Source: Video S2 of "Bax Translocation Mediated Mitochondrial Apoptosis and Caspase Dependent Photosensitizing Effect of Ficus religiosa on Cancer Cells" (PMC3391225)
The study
The authors treat cultured human breast cancer cells, and non-tumour cells for comparison, with the leaf extract (FAE) and test its effects on growth, survival, mitochondria and caspases.

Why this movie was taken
It is a live-imaging test in which treated cells are repeatedly exposed to excitation light. MCF-7 cells stably express the caspase sensor ECFP-DEVD-EYFP; when caspases cut it, FRET is lost and ECFP rises relative to EYFP. Cells were also stained with TMRM, a dye reporting mitochondrial membrane potential, and given 100 µg/ml FAE. Single panel, merged TMRM, ECFP and EYFP-FRET channels; colours are not specified, but red is probably TMRM and green to cyan the sensor. CARV confocal microscope, one image every 2 min, a shorter interval than the 5 min of a companion movie; a separate movie shows DMSO-only controls. The text mentions 200 frames, the file has 108, so time per movie frame is uncertain. No clock or scale bar is visible in the frames supplied.

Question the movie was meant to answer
What happens to the appearance, TMRM signal and sensor fluorescence of extract-treated cells under frequent illumination?

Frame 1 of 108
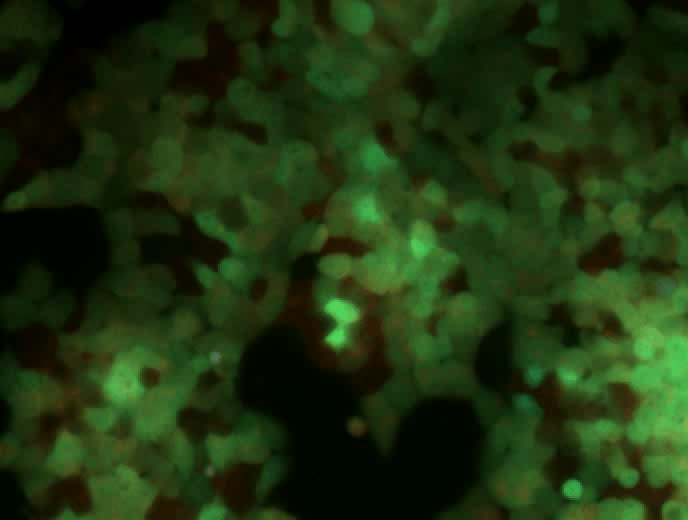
MCF-7 breast cancer cells form a crowded epithelial sheet here, broken by a few cell-free gaps, and most still look like a living, attached monolayer. Their respiring mitochondria pump protons outward, and the resulting voltage draws in the cationic dye TMRM, so losing that voltage releases the dye. The cytosolic sensor keeps ECFP and EYFP joined by a DEVD linker, with energy passing between them until an executioner caspase cuts it. MCF-7 cells lack caspase-3, so any cutting would probably fall to caspase-7. In one study they died by a caspase-dependent route with no measurable DEVD cleavage [PMC2376174], so a silent sensor alone would not exclude apoptosis.

Most cells show the FRET-dominated signal of an intact sensor, at brightnesses that differ widely, probably reflecting uneven expression and cell thickness. Scattered cells show mainly weak TMRM, consistent with low sensor expression and some retained potential. The dye is diffuse, whereas DMSO-only cells in the companion movie show rings and threads of TMRM around the nucleus. Some mitochondria may therefore be depolarized already as filming starts, though softer focus could also hide them. A couple of small cells beside a gap already lean toward ECFP, so they may have active caspases, and a few compact, bright cells may be rounding, dividing or dying.

The experiment asks whether extract plus frequent light collapses the potential and activates caspases. Excited TMRM and possibly plant pigments can generate reactive oxygen, while bleaching can mimic dye loss or a FRET change, so light-matched DMSO controls matter.

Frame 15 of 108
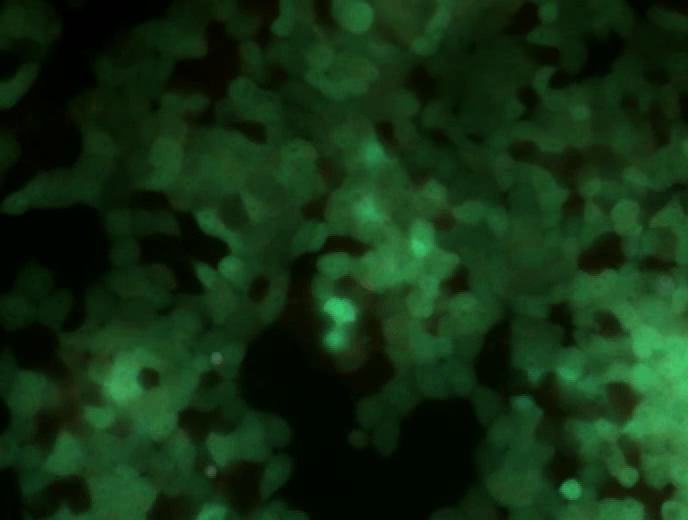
The MCF-7 sheet is losing its TMRM signal while its cells stay attached and largely keep their shapes. The loss is gradual and nearly synchronous, and roughly half or more has gone: the low-sensor cells fade to near background, as does the small cell in the gap. DMSO-only cells filmed at the same interval lose less than a tenth over as many frames, so bleaching of TMRM alone is an unlikely explanation. Mitochondria are probably depolarizing across the sheet under extract, with or without help from light. In other cells, apoptotic depolarization is usually abrupt within each cell and staggered between neighbours, so this shared decline does not by itself show apoptosis.

The sensor still fills most cells, suggesting that they have not lost membrane integrity and leaked it. Its balance moves toward ECFP by about a fifth: ECFP itself brightens while EYFP dims slightly, as expected if energy transfer weakens or EYFP is damaged. Fading TMRM cannot produce that, and DMSO cells show no such shift. The change is nearly equal everywhere, bright pair beside the gap included, so it looks like a shared chemical change, perhaps oxidative or acid damage to EYFP, more than caspases firing cell by cell. A weak, sheet-wide cleavage remains possible. The lower cell of the pair also dims and blurs, which could be early rounding or a change of focus.

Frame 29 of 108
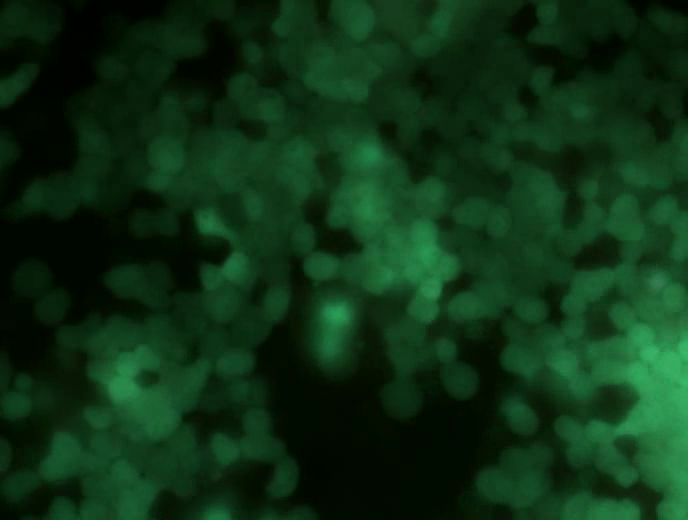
The MCF-7 cells are now losing their spread shape and their grip on one another and the dish, with most of the rounding in the second half of this interval, and the first cells are losing their sensor. Angular, tightly packed cells become smooth discs, and the narrow tongue between the two central gaps breaks up. Its tip cells round first, then fade where they stand within a few frames, leaving only a dim haze, so the gaps merge. Other cells beside the gap go the same way, and a bright round cell near the right-hand cluster vanishes between two frames. The in-place fading suggests leakage through a failing plasma membrane, while the abrupt loss could be rupture or detachment. Actomyosin contraction with loss of focal and cadherin adhesions probably drives the rounding, whether from extract, light-generated oxidants or both.

TMRM is down to about a quarter, so rounding follows most of the dye loss. That order fits mitochondrial failure before detachment. DMSO-only cells filmed at the same interval keep about nine-tenths of their TMRM and stay spread, so neither change is explained by light alone.

The cells that stay bright keep diffuse sensor, suggesting intact membranes, and I see no clear blebbing. The shift toward ECFP levels off at about a quarter above the start and remains sheet-wide, without cell-by-cell ECFP jumps, so caspase activation is unproven. The bright pair dims and blurs, probably lifting out of focus.

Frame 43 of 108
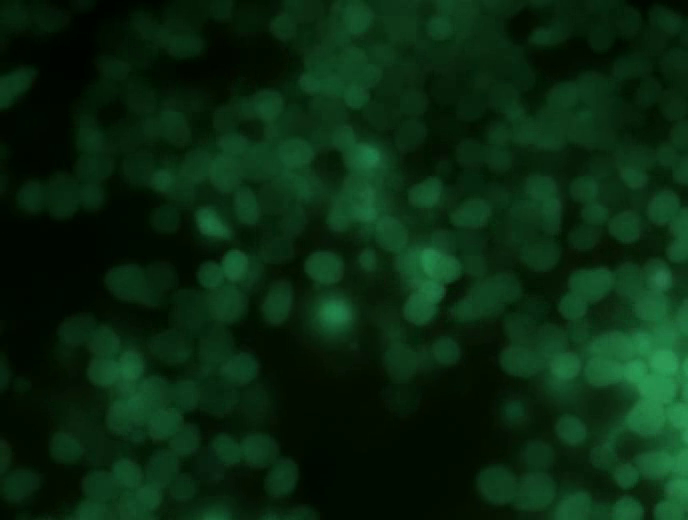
More MCF-7 cells now lose their sensor one after another, while the rest of the sheet keeps rounding up and coming apart into separate discs. A rounded cell at the gap margin dims to a faint ghost in place and is gone a few frames later. Its neighbour fades more slowly, the lower cell of the bright pair disappears abruptly midway, and another cell near the right-hand cluster vanishes close to the end.

These staggered losses stand out from the slow sheet-wide dimming. DMSO-only cells barely dim over as many frames, so ordinary bleaching does not explain that dimming either; it may combine slow leakage with the disappearance of cells above and below focus. A ghost that fades without moving suggests plasma-membrane permeabilization and leakage of the cytosolic sensor, though detachment out of focus could explain other losses.

I see no fragmentation and no convincing ECFP rise in single cells before the losses. In other cancer cells carrying an ECFP-DEVD-EYFP probe, loss of the probe without a ratio change marks primary necrosis [PMC5253725]. These deaths therefore look more like oxidative, necrosis-like death than classical apoptosis, probably from light plus extract. The earlier sheet-wide shift toward ECFP leaves open a weak caspase phase before the membrane fails.

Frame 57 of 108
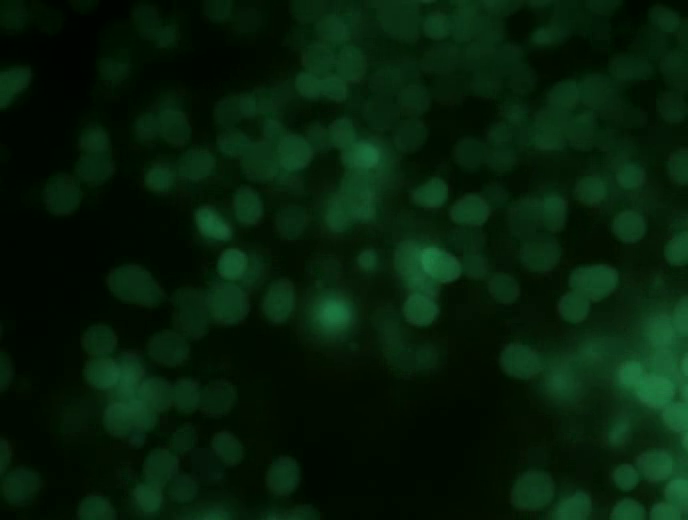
The one-by-one sensor loss is now spreading through the MCF-7 population, turning the sheet into scattered, rounded survivors. Each cell follows its own timetable. A round cell at the gap margin holds its signal for most of the interval, then drops to a faint ghost in place. Near the right-hand cluster, an isolated disc fades within a few frames and a brighter neighbour vanishes soon after, leaving only a speck, while the cluster itself thins.

Nearby cells dim only slightly over the same frames, so bleaching cannot explain the abrupt losses. The ghost strengthens the case for membrane permeabilization and cytosolic leakage, although some missing cells may have floated away. The staggering probably reflects cell-to-cell differences in antioxidant capacity or membrane repair under a shared oxidative load.

I still see no blebbing, fragmentation or clear ECFP rise before the losses. A few remnants lean toward ECFP but are too dim to indicate caspase activity, so necrosis-like death remains the better fit.

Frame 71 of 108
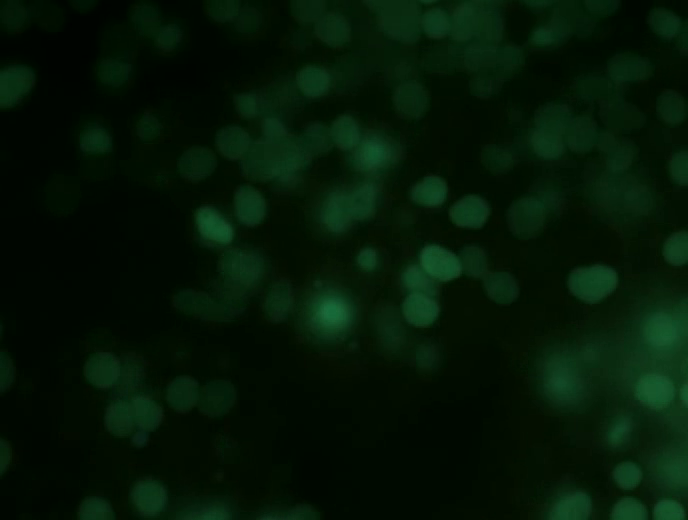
The MCF-7 cells keep dying one at a time, and touching neighbours do not share a fate. In a doublet above the right-hand cluster, the smaller cell loses its sensor within a few frames while its partner stays bright and in place. The cell beside the cluster at the gap margin holds its signal until mid-interval, then falls to a ghost and disappears. The left-hand cluster thins mostly near the end.

This long plateau followed by rapid loss suggests that each cell crosses a damage threshold, after which its plasma membrane probably fails and cytosolic sensor escapes. A cell at the sheet's left edge dims but persists as a faint disc in place, which favours leakage over detachment there; vanished cells could still have floated away.

TMRM shows no recovery. I see no blebbing or convincing ECFP rise before these losses; one tiny ECFP-leaning body by the left cluster could be debris. Lytic death still fits best. DMSO-only cells filmed for as many frames stay spread and keep their sensor, so light alone does not explain it; whether extract suffices or needs the light to kill this fast remains open.

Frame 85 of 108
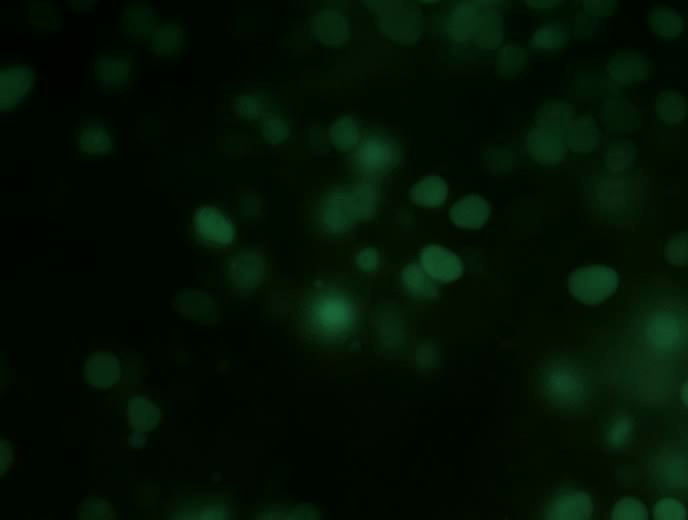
The MCF-7 cells continue to lose their sensor one by one, and the way they fade now points more clearly to membrane failure. The oval cell beside the bright elongated cell stays nearly steady for most of the interval, then fades over a few frames to a ghost of about the same size and place. The lowest cell of the central trio does the same slightly earlier, while its touching partners stay bright. Detaching cells would be expected to shift or blur, as the hazy, probably lifted cells do while keeping their signal. Cytosolic leakage through a permeabilized membrane therefore explains these two losses best.

Other cells fail in the same way earlier in the interval. One in the left cluster dims to a faint disc at its own position over three or four frames, and a round cell in the crowded group above the trio does so a little later. A few neighbours leave only a haze, so floating away remains possible for them.

The bright survivors do not shrink or fragment; the outlines of four followed cells widen by several percent, more like slight swelling than apoptotic shrinkage, although flattening or focus could add to it. The dying cells show no clear ECFP rise first. The tiny ECFP-leaning body persists beside a surviving left-cluster cell, so it could be a shed fragment, but it alone is not evidence of caspase activity.

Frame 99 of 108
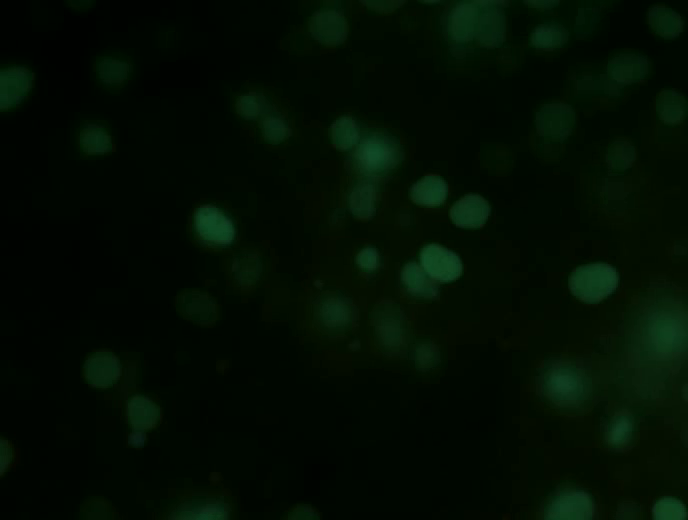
The surviving MCF-7 cells keep failing one at a time, and the hazy, probably lifted cells are now dying too. The brightest of these, in the central group, loses most of its sensor without moving away, but over the whole interval rather than a few frames. This slower loss suggests a smaller or more gradual membrane leak, although defocus could contribute. The hazy cell below the right-hand cluster drops within a few frames before mid-interval, and the one above that cluster fades near the end, so my earlier contrast between lifted cells that keep signal and attached cells that leak was too simple.

In the central touching pair, one cell fades early while its partner lasts longer, dimming. The round cell beside the bright elongated cell holds until past mid-interval, then falls to a ghost in place. The right-hand cluster loses members stepwise.

Four sharply focused central cells barely dim, so bleaching cannot account for these losses. They may simply tolerate more oxidative damage. I see no fragmentation or ECFP rise before loss, so lytic death remains the better fit.

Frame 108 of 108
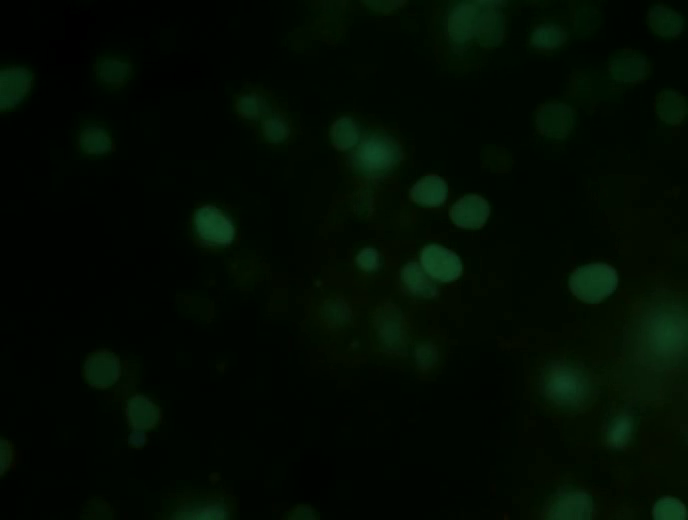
The MCF-7 cells keep dying singly to the end of the movie. The dim oval cell below the bright elongated cell holds its sensor for most of the interval, then falls within a few frames to a barely visible ghost in place. The cell beneath the hazy central cell fades earlier and more gradually without moving, and one at the upper edge also disappears. Membrane permeabilization with sensor leakage probably explains the in-place losses, while the sharply focused central cells stay bright.

The elongated survivor is a smooth oval with small dark spots, which could be nucleoli, so some discs may be nuclei retaining sensor after the cytoplasm emptied. Against this, its outline has widened by about a third since the middle of the movie, while its sensor dimmed by only about a sixth. A cell that swells and dilutes its sensor fits that better, and any emptying of cytoplasm would have to have come earlier.

TMRM never recovers, and I see no fragmentation or ECFP rise before loss. The movie favours lytic, probably oxidative death over classical apoptosis. DMSO-only cells filmed for the same number of frames remain a spread sheet with TMRM and sensor, so the extract is needed; how far light adds to it is unsettled.

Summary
Respiring mitochondria hold a voltage that retains TMRM, while the cytosolic sensor reports caspase cleavage and, if it leaks, membrane failure. At one image every 2 min per movie frame the film covers about 3.5 h. It would cover nearly twice that if 200 images were compressed into it, so the times below are nominal.

At frame 1 (0 min) the MCF-7 cells form a crowded sheet with visible, diffuse TMRM. By frame 15 (28 min) roughly half or more of the TMRM is gone, and by frame 29 (56 min) about three-quarters. Over the same period the sensor shifts toward ECFP by about a quarter across the whole sheet, then levels off. The cells round up and separate between about frames 18 and 29, probably through loss of adhesion, and the first ones lose sensor beside the central gap then (frames 18 to 28, 34 to 54 min). Losses spread one by one afterwards. The area still clearly filled by sensor falls from about 80% of the field at frame 29 to 60% at frame 57 (112 min), 26% at frame 85 (168 min) and 12% at frame 108 (214 min). Several cells fade to ghosts in place, which probably reflects leakage through permeabilized membranes. Others may have floated away.

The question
The movie answers the descriptive question. Under extract and frequent illumination, the cells lose TMRM and their sheet organization (frames 1 to 29), then their sensor, individually (from about frame 18 to the end). In the DMSO movie, filmed at the same stated interval for as many frames, cells stay spread, keep about 85% of their TMRM and 95% of their sensor, and show no ECFP shift. Light or bleaching alone therefore does not explain the changes, assuming equal exposure; the extract is needed. TMRM falls at least as fast in the 5 min extract movie despite fewer exposures, which also argues against bleaching. The early ECFP shift is real, since ECFP brightens while EYFP dims, but it is small and shared by all cells, so photo-oxidative or acid damage to EYFP is as good an explanation as weak caspase cleavage. I see no cell-by-cell ECFP rise, blebbing or fragmentation before sensor loss. With an ECFP-DEVD-EYFP probe in other cancer cells, loss without ratio change marks necrosis [PMC5253725]. Lytic, necrosis-like death fits better than classical apoptosis, but caspase activity is not excluded, especially as MCF-7 cells lack caspase-3 and can die without DEVD cleavage [PMC2376174].

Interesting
1. Light may speed the killing. Sensor falls to half by about 110 min here but only by about 245 min in the 5 min extract movie, after a similar number of exposures (about 57 and 50), and the clear ECFP shift appears only here. Extract pigments or TMRM could act as photosensitizers. Confidence is low to moderate, from one field each with nominal times. Test with extract in the dark, varied light dose and an antioxidant.

2. Touching cells do not share a fate. From frame 57 to 108 some central cells dim only modestly while neighbours vanish, and their outlines widen by roughly 10 to 35%, so swelling may dilute the sensor. This could reflect different antioxidant capacity or membrane repair. Some survivors could instead be nuclei retaining sensor, though their outlines show no sudden reduction. The staggering is clear; its cause is a guess. Test with an oxidant sensor, a nuclear stain and an impermeant DNA dye.

3. Most TMRM loss precedes rounding, and rounding precedes most sensor loss. Mitochondrial failure could starve adhesion and membrane repair of ATP. Confidence in the order is good, in causation low. Test with an ATP sensor and an uncoupler.

